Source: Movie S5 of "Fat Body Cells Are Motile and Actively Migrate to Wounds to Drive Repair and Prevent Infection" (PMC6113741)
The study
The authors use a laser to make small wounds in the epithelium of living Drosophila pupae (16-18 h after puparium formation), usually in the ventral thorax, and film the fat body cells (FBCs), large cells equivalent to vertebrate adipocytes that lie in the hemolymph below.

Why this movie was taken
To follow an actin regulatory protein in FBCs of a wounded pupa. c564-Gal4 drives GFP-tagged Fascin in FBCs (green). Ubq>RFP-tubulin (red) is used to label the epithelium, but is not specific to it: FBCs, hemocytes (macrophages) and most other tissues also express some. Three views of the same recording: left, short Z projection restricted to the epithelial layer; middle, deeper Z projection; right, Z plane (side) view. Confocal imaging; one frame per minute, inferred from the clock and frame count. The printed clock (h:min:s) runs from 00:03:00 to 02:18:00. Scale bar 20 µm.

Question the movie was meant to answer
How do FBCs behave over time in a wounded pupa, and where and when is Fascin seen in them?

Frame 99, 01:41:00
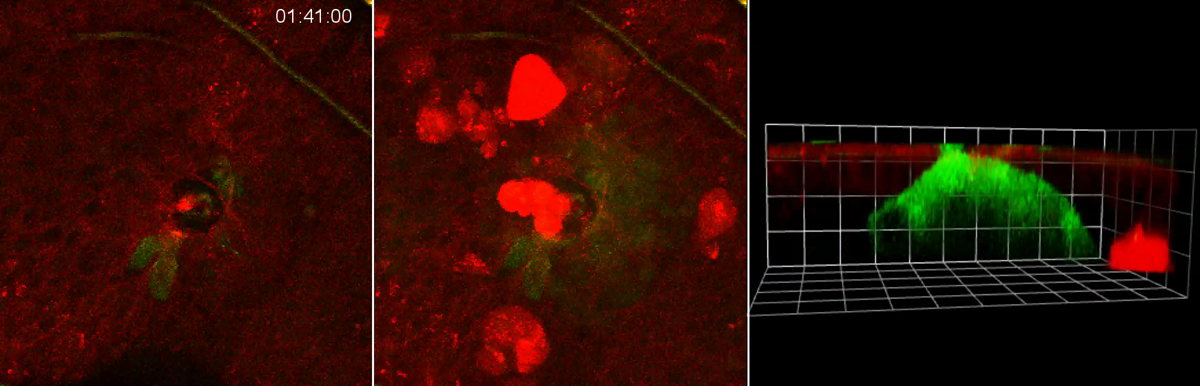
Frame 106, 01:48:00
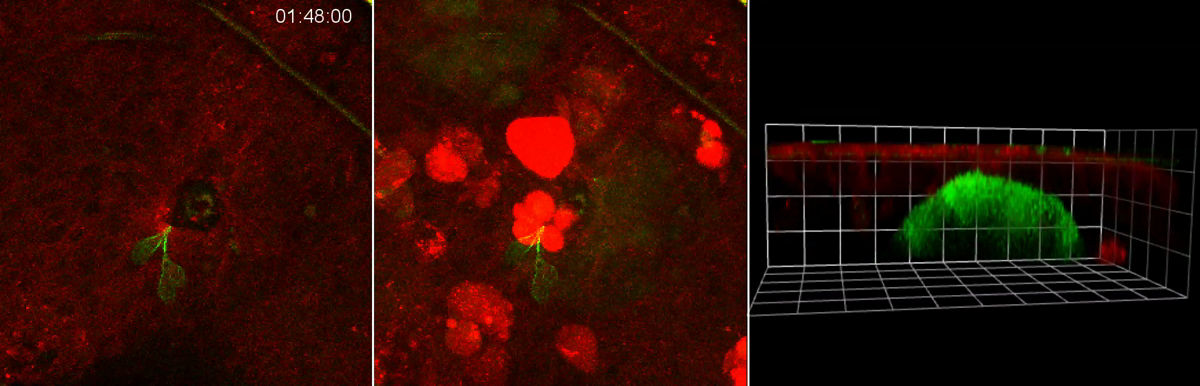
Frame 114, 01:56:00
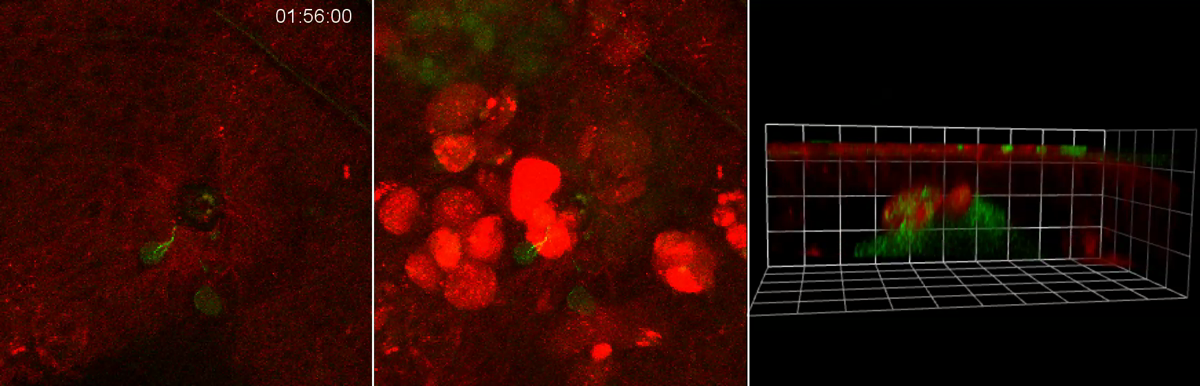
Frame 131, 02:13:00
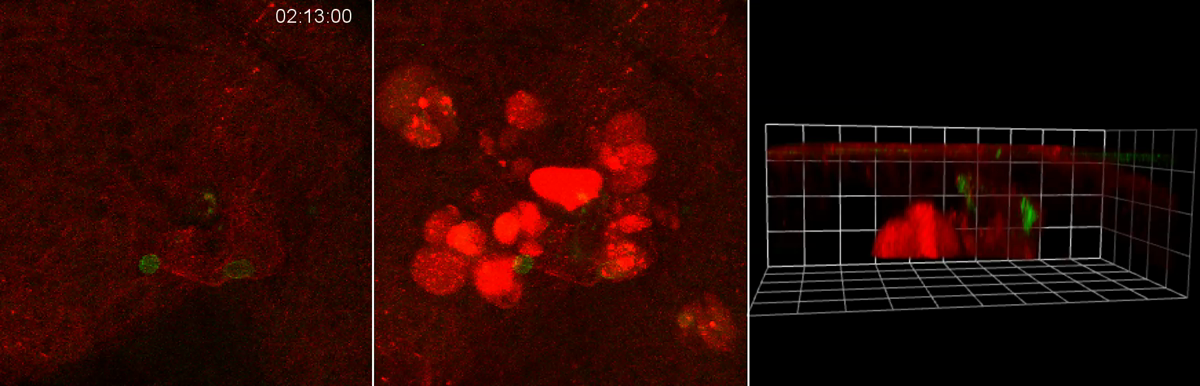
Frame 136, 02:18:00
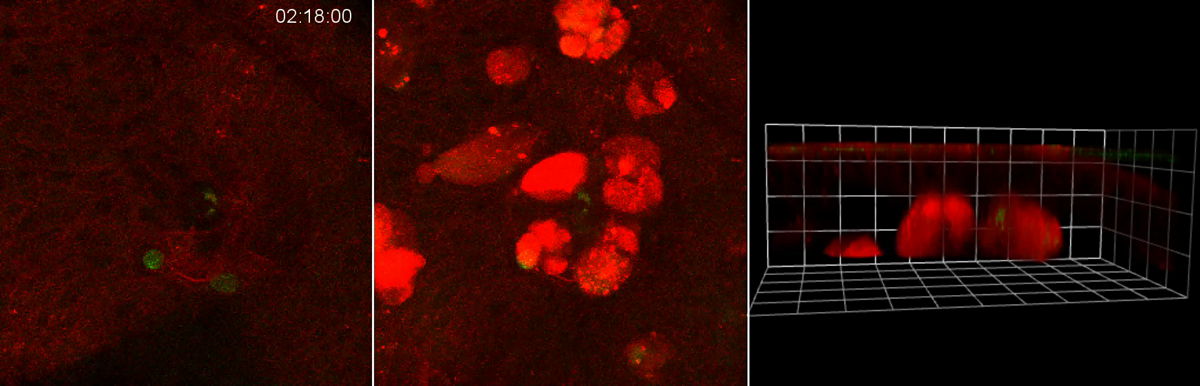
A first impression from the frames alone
The departing FBC leaves rounded pieces of itself at the wound. Seen: the receding flange resolves into two finger-like lobes by 1:41. Thin Fascin-rich stalks join them to the margin, then thin and break between about 1:53 and 2:02. Two smooth Fascin-positive spheres remain after the cell body has gone, until the end at 2:18. Inference: flange cytoplasm trapped outside a tightening hole is pinched off, so detachment costs the cell some material. Shed adipocyte-like fragments could carry wound products or become debris.

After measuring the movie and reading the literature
Departing fat cells can leave pieces at wounds
In two of five filmed fly wounds, when the giant fat body cells plugging the hole pulled away, parts of the flap spread around the wound edge clearly stayed behind, drew out into lobes on thin stalks and rounded up into separate blobs about 7 to 9 micrometres wide.

What could not be tested comes first: there is no membrane marker, Z-stack or FRAP, and the hemocyte-ablated movies end before separation. Cause, full scission and depth therefore stay open.

Fat body cells swim to pupal skin wounds and spread an actin-rich flange around and out of the hole. The source paper says they later detach and swim away. In Movie S5 the departure is not clean. Until about 1:39 the lower flange is a continuous Fascin-positive sheet. It splits into two lobes, and by 1:47-1:51 each hangs on a bright Fascin stalk from the margin. The lobes part at 1:52; one stalk disappears by about 1:56 and the other breaks into dots at 1:59-2:03. One round body of about 7.0 µm and one moving ovoid of about 7.6 µm remain to the last frame, after the cell body has gone. The first reader's observation holds, except that only one remnant is a stationary sphere and the late stalk break may be the collapse of a tail already cut from the body.

A second pupa with cytosolic GFP shows the same sequence at a large wound: the flange necks into stalked lobes and leaves several rounded pieces and an angular one. Fascin overexpression is thus not required. A smaller remnant is probable in Movie S4.

The count is 2 clear, 1 probable and 2 without a GFP remnant among 5 wounds in which withdrawal was filmed. The first Movie S2 clip and Movie S8 show none, although resolution or saturation limits both. Within the main wound, another flange patch withdraws fully. This is something that can happen, not a rule.

Pinching by a closing hole fits the geometry but is inference. Hemocytes are a serious rival: a cluster overlies the stalk root, and red nuclei lie with pieces that later move. Against that, measured overlap ranges from 0.00 to 0.67 and is zero for the ovoid in most frames, and it has no depth. Some green also lies well below the epithelium near hemocytes, so not everything stray is at skin level.

The figures of this experiment stop earlier: Fig. 5D at 1 h 31, Fig. 1F at 2 h 23. The nearest papers opened, the source and a 2025 study of unwounded pupae, do not mention left-behind pieces in the passages read. Migrasomes, germ cell lobes and leukocyte tethers are related, known from abstracts only. I score it as a new case of a known kind.

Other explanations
(a) Hemocytes pull or cut the pieces. For: a hemocyte cluster overlies the stalk root from about frame 101; overlap with saturated red at frame 136 is 0.67 and 0.35; in mmc3 clip 4 red nuclei lie with green spheres that shift about 20-27 µm between frames 643 and 649 (pieces not individually tracked, scale bar assumed 20 µm from the legend). Against: overlap for object 1 swings from 0.00 (frame 129) to 0.67, object 2 is 0.00 in most frames, and panels register at correlation 0.62 only; in mmc3 lobes and necks form at frames 625-635 before clear contact. As main cutter about 0.3; as later partner about 0.5. The decisive test, hemocyte-ablated mmc10, ends before separation.
(b) Adhesion to cuticle or epithelium leaves tails, as with retraction fibres or migrasomes, without a role for the hole: about 0.25.
(c) Intact small GFP-positive cells: about 0.04, because the main objects are continuous with the flange.
(d) Still joined to a fat cell by a thread below detection: about 0.06.
(e) Focus, drift or display artefact: about 0.02; the scar stays put while the objects change.

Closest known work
Opened: PMC6113741 (source): same cells and flange, detachment described, no pieces left behind in the passages read. Opened at search terms: PMC12148041: same cells swimming in unwounded pupae; returned passages report no shed pieces. These are the nearest papers opened; new relative to them is that flange material can stay at the wound. Abstracts only, so leads and not tests: PMC11473597 (migrasomes on retraction fibres); PMC9536838 (C. elegans germ cell lobes cannibalized by neighbours); PMC10431918 and PMC13694715 (leukocyte rear detachment at vessel walls, the second also in Drosophila). Seven of ten searches used; none returned fat body cells or adipocytes shedding pieces at a wound.

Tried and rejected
Noise and drift: rejected by segmentation with the scar as fixed reference. Spheres as hemocytes: rejected by origin from the flange. Engulfment by hemocytes: overlap measured after panel registration (offset 373 px, correlation 0.62), range 0.00-0.67, no depth, so not claimed. Need for hemocytes: mmc10 clip b keeps a bright cap over a sinking body but ends before separation, and clip a is too weak, so undecided. Loss of green in object 1 (30.6k to 16.9k, part of it stalk): not read as uptake or lysis, since focus and bleaching were not separated. The first reader's 'cost to the cell' is not supported: no cell volume was measured, and rough geometry with an assumed 45-50 µm cell gives the two remnants under 1% of its volume. A general rule that fat cells always leave pieces was dropped because of the wounds without remnants.

